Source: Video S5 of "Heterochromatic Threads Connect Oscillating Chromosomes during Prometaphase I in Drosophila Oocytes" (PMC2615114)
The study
The authors use live imaging and fixed oocytes to examine how homologous chromosomes that have not recombined (achiasmate) behave on the meiosis I spindle before metaphase I arrest.

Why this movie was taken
It is one of a set of live recordings of mid-prometaphase I oocytes, about stage 13, dissected from 2-3 day old females. The genotype is FM7/X: the balancer FM7 suppresses exchange with the normal X, so the two X chromosomes are achiasmate; the 4th chromosomes are always achiasmate. Oocytes were injected with OliGreen (DNA, green; looks yellow where it overlaps red) and rhodamine-conjugated tubulin (spindle microtubules, red). Single panel, both channels merged. Each frame is a maximum projection of a 10-slice confocal stack with 1 µm steps, about 40 s apart, at 23-24°C. The printed clock runs from 0.00 to 36.76 min. No scale bar is given.

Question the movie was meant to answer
How, if at all, do the chromosomes change position relative to one another and to the spindle over time?

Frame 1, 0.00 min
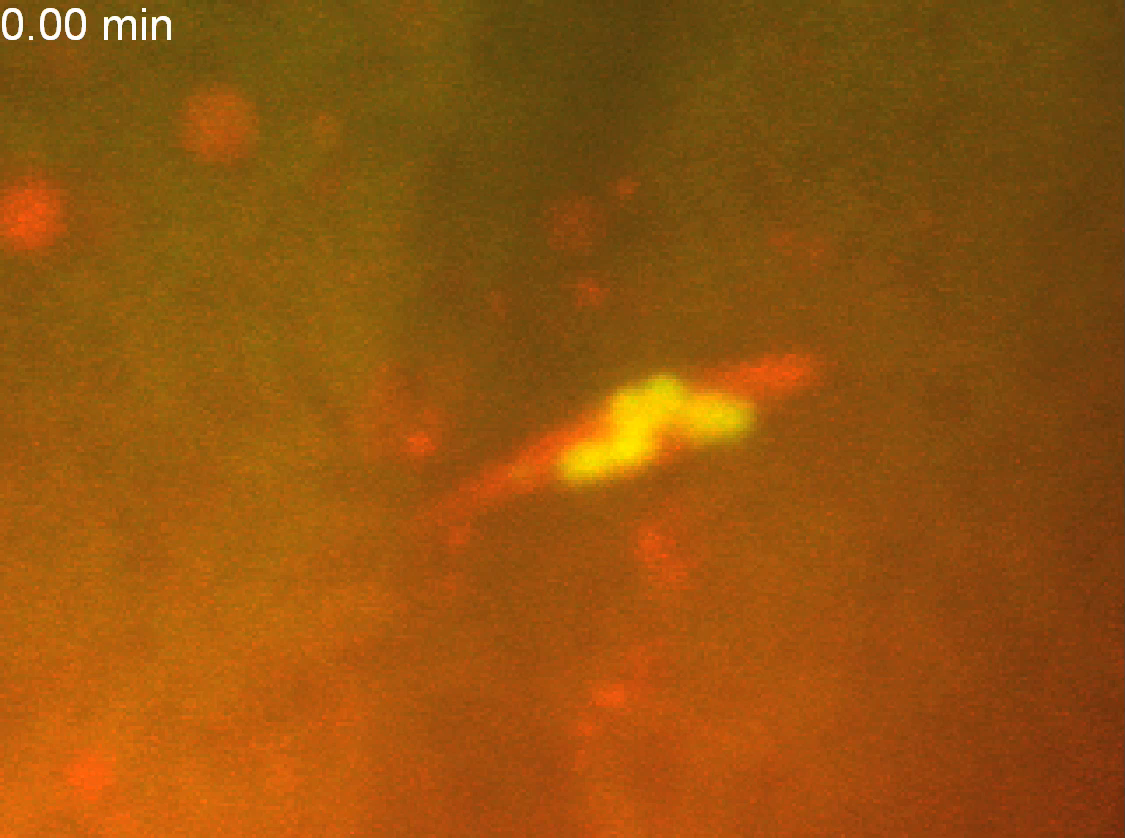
The Drosophila oocyte builds its meiosis I spindle without centrosomes: in earlier work, microtubules gather around the chromosomes and motors such as Ncd bundle them into tapered poles. Homologs joined by crossovers resist being pulled apart, so tension can hold each bivalent near the middle. The FM7/X pair and the tiny 4th chromosomes lack that link; in other studies, they depend on heterochromatin pairing and the chromokinesin Nod, which pushes chromosomes away from the poles. The movie asks whether such partners, before metaphase arrest, stay put or shift relative to each other, the other chromosomes and the spindle.

The oocyte already has a bipolar spindle, with rhodamine-tubulin tapering to two ends, one arm longer and fainter than the other. Its chromosomes are not packed into a compact, rounded mass: the OliGreen-stained DNA forms a bent, lobed chain, with one lobe reaching along each half-spindle, and the lobe toward the shorter arm lying along the spindle's flank. The lobes could be X's, autosomal bivalents or both, because OliGreen stains all DNA. A faint OliGreen-positive speck sits by itself on the longer arm, poleward of the DNA lobe. It is probably a 4th chromosome, which in other work usually lies closer to the pole than any other chromosome on its arm (PMC4321026). One frame cannot show whether the lobes are moving out, returning or holding still.

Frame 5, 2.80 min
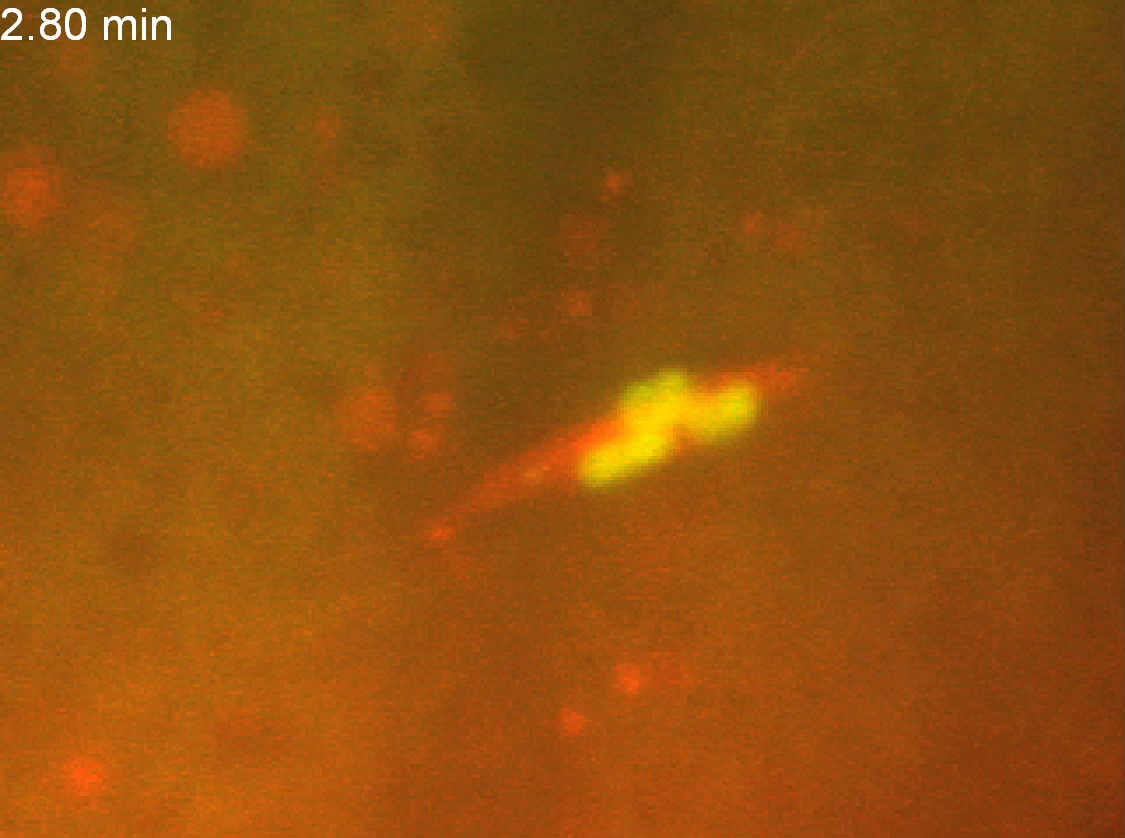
The chromosomes keep their basic arrangement, one lobe in each half-spindle, while the DNA chain adjusts modestly within it. The lobe on the shorter arm swings from the flank toward the spindle axis without clearly advancing poleward. The chain ends only about 4% shorter than it began, within its frame-to-frame fluctuation, so it has not clearly compacted. Poleward pull on the kinetochores, opposed by Nod-type push, could produce such small shifts, but slight tilting of the spindle within the projection could too.

The presumed 4th chromosome stays separate on the longer arm in every frame of this interval. It keeps roughly the same distance from the neighbouring lobe as both shift, so it makes no independent excursion yet.

The shorter arm's tubulin looks fainter, from fewer microtubules, bleaching or tilt. The spindle remains bipolar.

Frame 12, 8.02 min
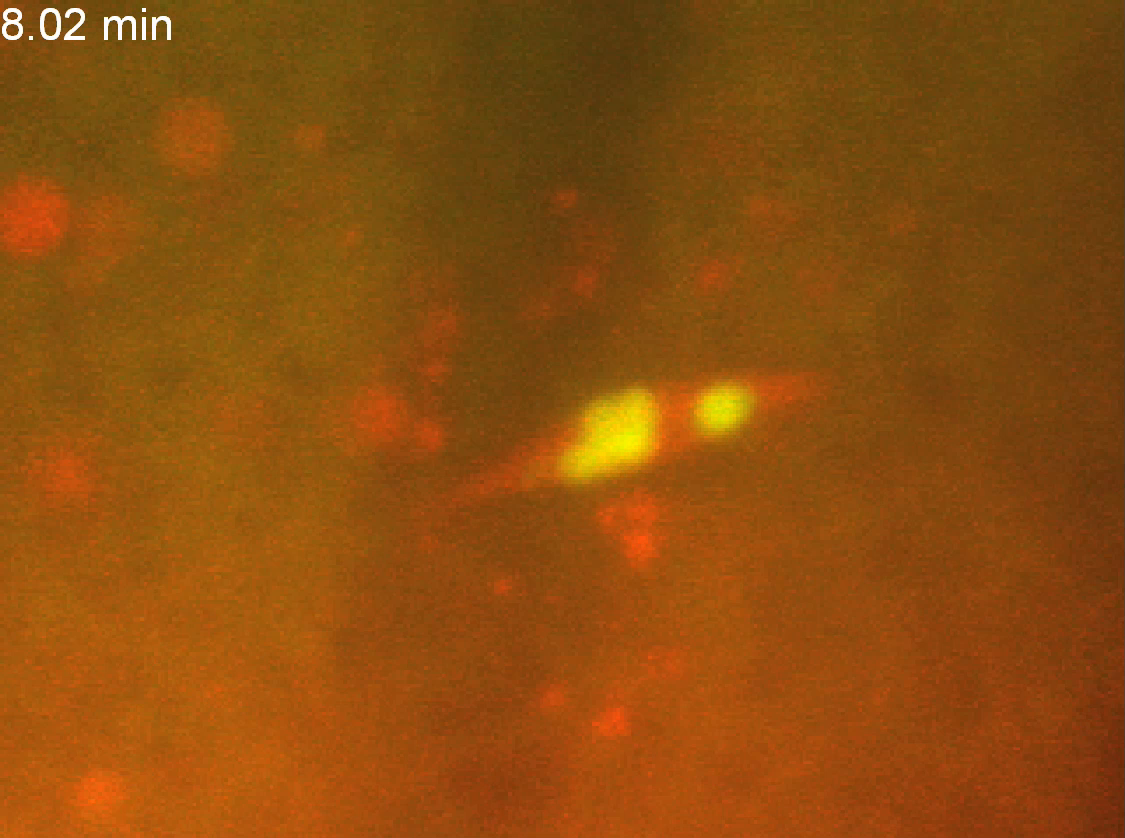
One body of DNA has come away from the rest, and it is probably both X's moving together. The lobe on the shorter arm stays joined to the chain by a narrowing neck through 4.21 min. By 4.91 min the neck has less than half its neighbours' DNA signal, and from 5.92 to 8.02 min a rounded, separate body lies across a gap with tubulin and almost no DNA signal. It has not advanced on its pole; the gap opens mainly because the remaining chromosomes draw together into an ovoid mass.

The body carries about 26-28% of the projected OliGreen signal. That is close to the roughly one quarter expected for an X pair, and about twice the share of a single X; presumed single X's in another FM7/X oocyte of this study carried 8-13%. Projection makes such shares approximate. Achiasmate homologs have been reported together on one side of the plate (PMC2631148), so the pair may have left as a unit, with no crossover to keep either X tense at the middle. Poleward kinetochore pull balanced by Nod could hold it midway along its half-spindle.

The split began before the slightly longer recording gap between 4.91 and 5.92 min, so that gap did not create it. The presumed 4th stays visible as a faint, separate speck beyond the mass on the longer arm.

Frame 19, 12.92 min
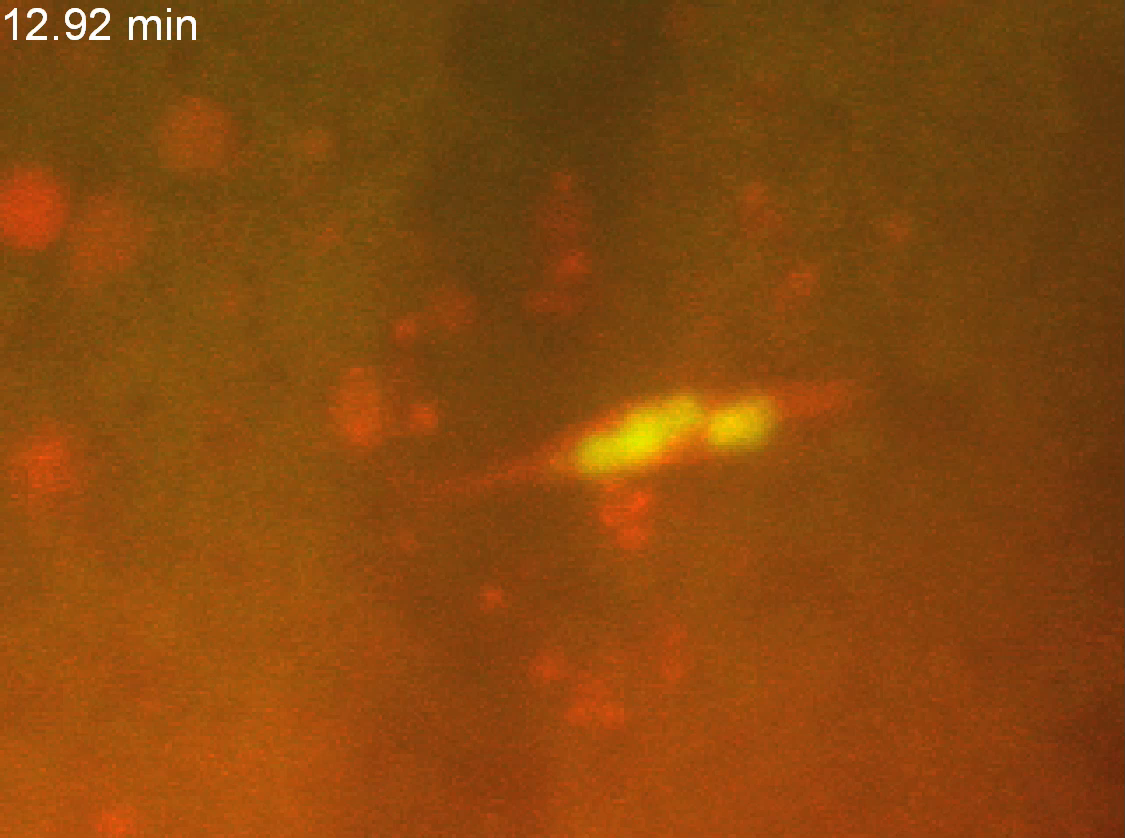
The separated body and the main mass come almost back into contact, so their parting was not a one-way step toward segregation. The gap stays roughly constant until 11.52 min, halves by 12.22 min, then nearly closes by 12.92 min. The main mass contributes most of this: it stretches from a compact ovoid into a slimmer, lobed chain, sending one end toward the detached body. That body has also elongated along the spindle since about 10.12 min, and it moves slightly back toward the mass at the end.

The spindle is no shorter, so foreshortening alone is an unlikely cause, although projection cannot prove contact. If the detached body is the X pair, a shift in the balance between poleward kinetochore pull and Nod's push could send it back. Its elongation might reflect the two X's being drawn apart along the spindle while still associated, but no boundary between them is resolved. The stretching mass suggests that the autosomes rearrange too.

The presumed 4th draws in on the other arm: at 8.72 to 9.42 min it sits nearer the mass than before, and from about 10.12 min it is at most a faint stub on the end of the mass.

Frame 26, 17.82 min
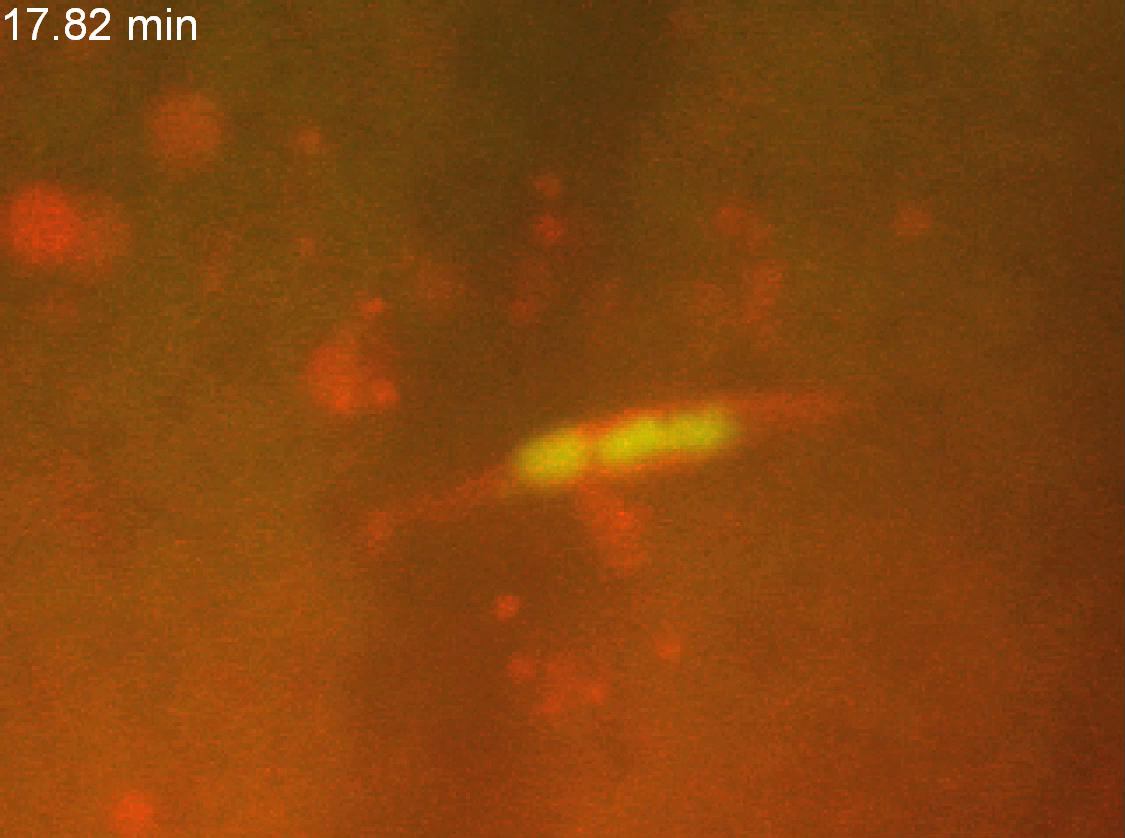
The body detached on the shorter arm rejoins the main mass, and then a different one begins to part on the opposite arm. By 14.32 min the DNA forms one continuous lobed chain, still unbroken at 15.72 min. A notch opens near its longer-arm end at 16.42 min, and by 17.82 min a rounded body lies beyond a deep constriction there, while the returned body stays with the two-lobed mass. This parting is less complete than the first: DNA signal between the bodies stays above half of its neighbours', whereas the earlier gap was nearly empty, so a link or blur across a narrow gap both remain possible.

Both half-spindles have now let a body part, and one has taken it back, while the spindle stays bipolar. This fits chromosomes shifting back and forth rather than anaphase. The new body is probably not a lone X. It holds about 35% of the DNA signal, near the share of one large autosomal bivalent, so either an autosome has shifted or an X carries much other chromatin with it. Projection could hide a gap during the joined phase, but the switch of sides is hard to explain by tilt alone. A faint stub on the longer-arm end of the DNA at 15.72 to 17.82 min is probably a 4th abutting it.

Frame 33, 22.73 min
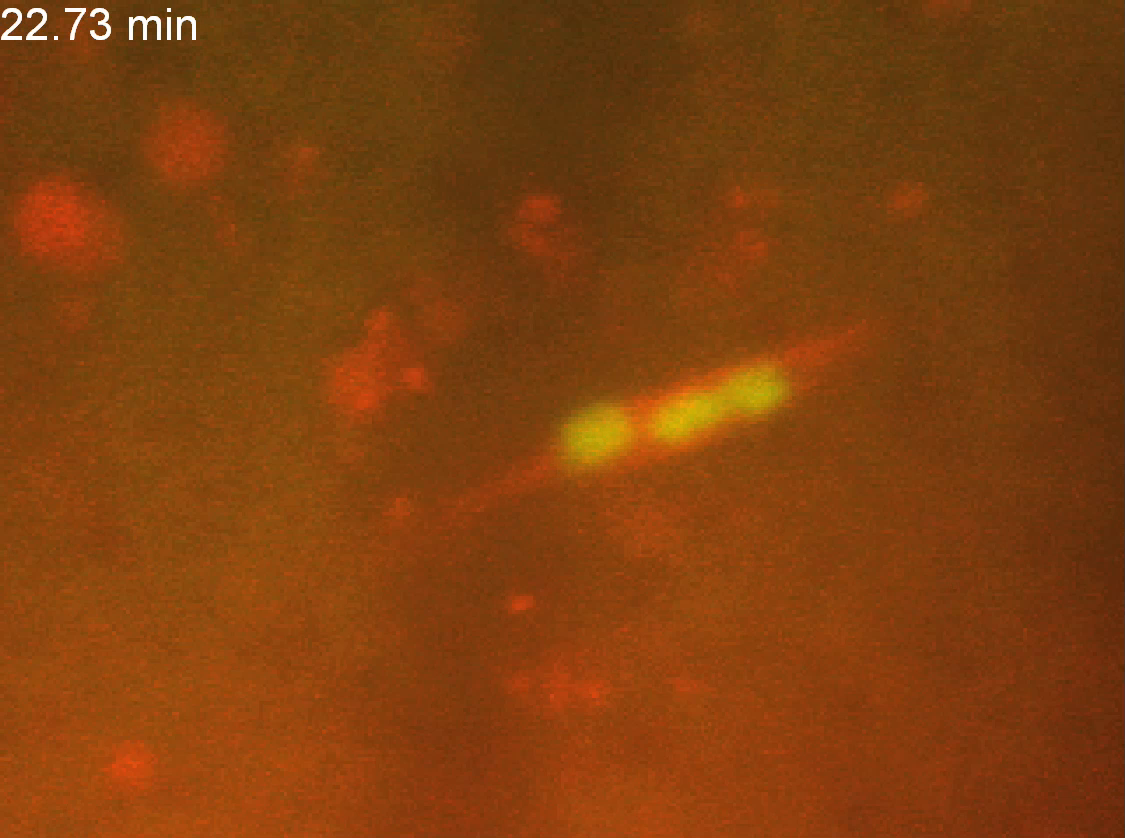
The DNA now resolves into a row of three bodies, and the constriction on the longer arm proves as reversible as the earlier gap. From 18.53 min the row runs outer, middle, outer along the spindle. The longer-arm body and the middle one draw together until DNA is nearly continuous around 19.93 to 20.63 min, then part again, leaving the clearest gap on this side by 22.73 min. The shorter-arm body, notched off from the middle one by 18.53 min, keeps much the same shallow notch to the end.

The three bodies hold about 36%, 37% and 27% of the DNA signal, from the longer arm to the shorter. These shares resemble two large autosomal bivalents plus the X pair better than two single X's flanking the autosomes, which would leave only about an eighth of the DNA in each outer body. The shorter-arm body has the same share as the one that detached and returned earlier, so it is probably the X pair again. Overlap in projection could distort the shares, and OliGreen cannot prove identities. Fluctuating kinetochore pull and Nod push could shift all three. The spindle also pivots slightly relative to the surrounding cytoplasm. It stays bipolar, and neither outer body makes a sustained run to a pole, so this still resembles prometaphase movement rather than anaphase. No separate 4th is resolved.

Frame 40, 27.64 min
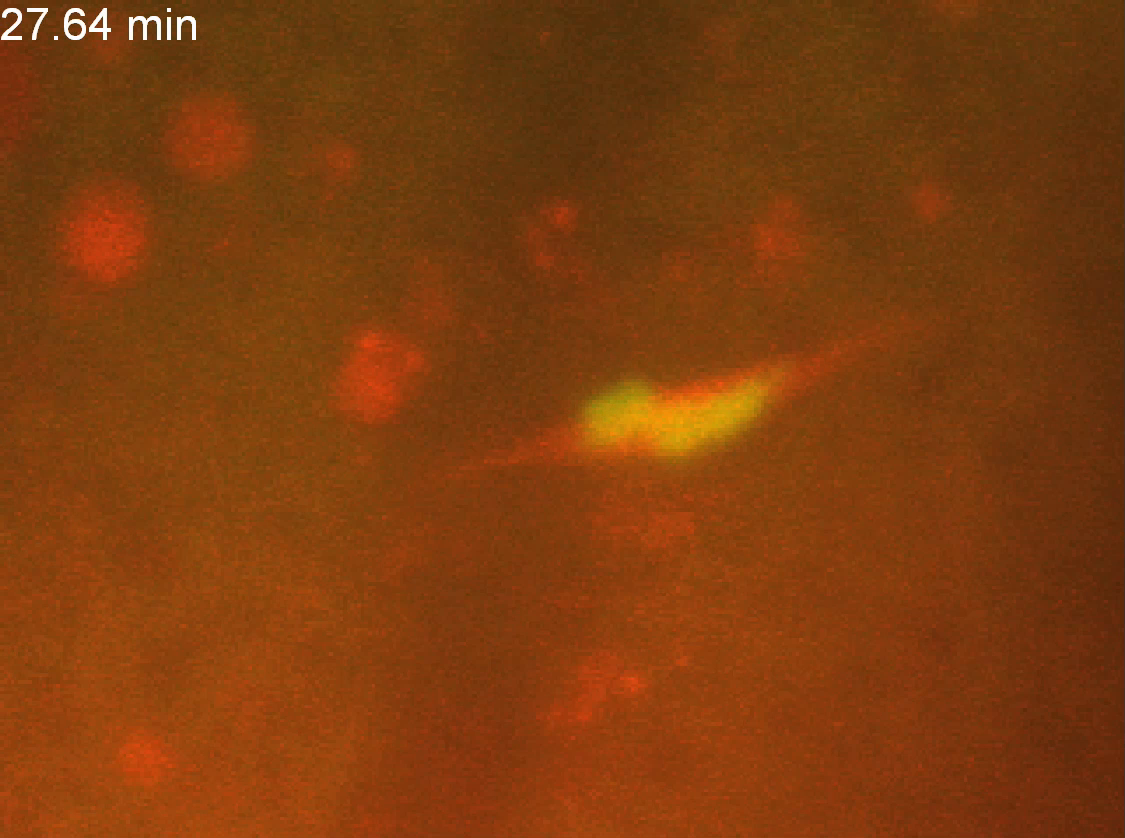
The body on the originally longer arm now returns, so all the large DNA bodies are together again and the second parting also proves reversible. The constriction holds through 24.14 min, narrows by 25.54 min, and is only a notch by 26.94 min. At 27.64 min the DNA forms one shorter, bent chain, with the returning body lying along one flank of the spindle and the central mass bulging toward the other. The body on the opposite arm, probably the X pair, has also blended into the central mass.

The spindle pivots slightly but looks no shorter, which argues against foreshortening as the main cause, though lateral overlap in projection could hide a narrow gap. A shift toward Nod's push over poleward kinetochore pull could bring the bodies in; the sideways offset suggests the chromosomes attach to different microtubule bundles. The arms are now more equal in length, as the formerly shorter one has extended or tilted into view.

Faint extensions appear at the ends of the DNA: a stub toward the originally longer arm at 23.43 to 24.14 min, and a thin tip toward the other at 27.64 min. They may be 4ths touching the larger chromosomes, but neither is separate.

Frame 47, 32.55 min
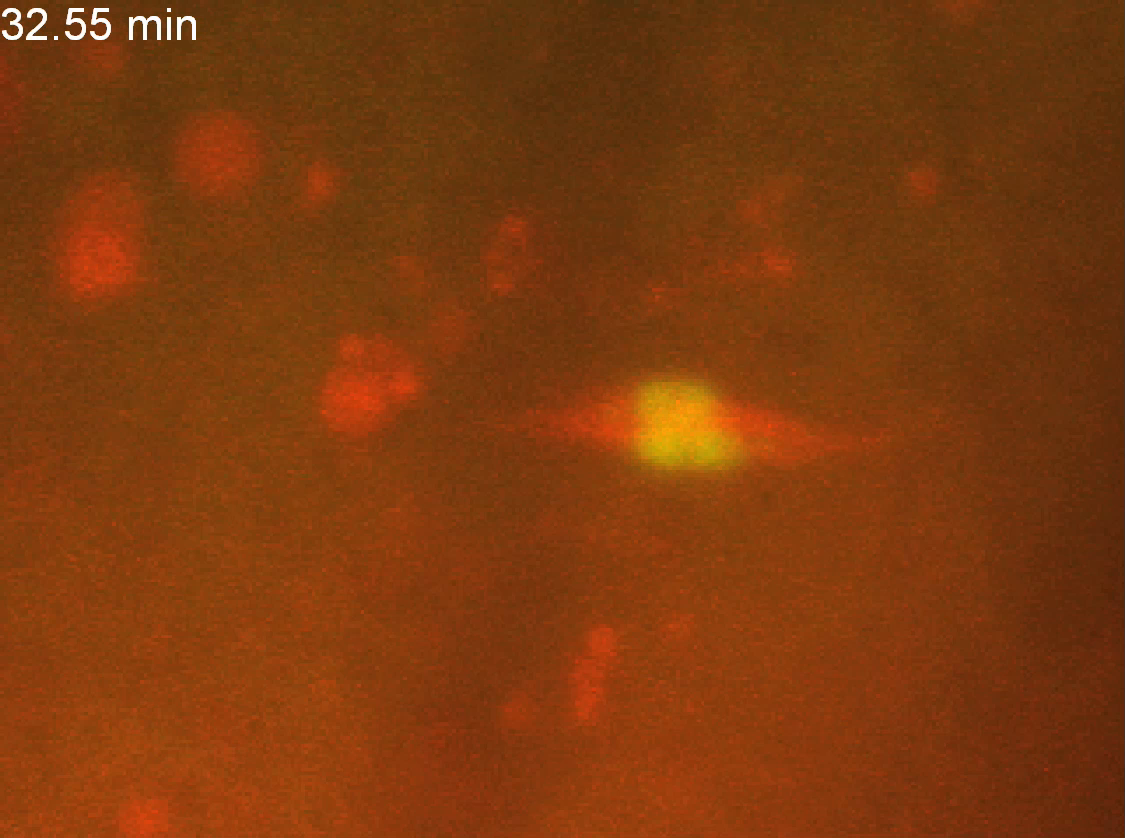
The chromosomes gather near the middle of the spindle, in the most compact arrangement of the movie so far. At first the DNA is still a bent chain; then, from about 29 min, the part extending along the originally shorter arm draws inward. By 31.15 min only a short tail remains, and by 32.55 min the DNA is a blocky mass spanning the spindle's width, with its two lobes on opposite flanks, side by side rather than end to end. The end that draws in is the one that held the presumed X pair, so the X's have probably returned to the midzone, with Nod's push prevailing over poleward kinetochore pull.

A tiny DNA speck shows beyond the tail at 28.35 min, and at 31.85 to 32.55 min one flanks the compact mass on each half-spindle, with similar brightness. These are probably the two 4ths on opposite arms, each just poleward of the larger chromosomes. Threads have been reported joining such partners (PMC4207608), but none is visible here.

Other work describes a compact chromosome mass and a shortened spindle at metaphase I arrest (PMC3154956), so this could be an approach to it, but earlier reunions reversed. The spindle bends, pivots and ends up shorter and thicker around the DNA. Real shortening or tilt could explain this, and tilt would exaggerate the compaction; still, the DNA shortens proportionally more than the spindle.

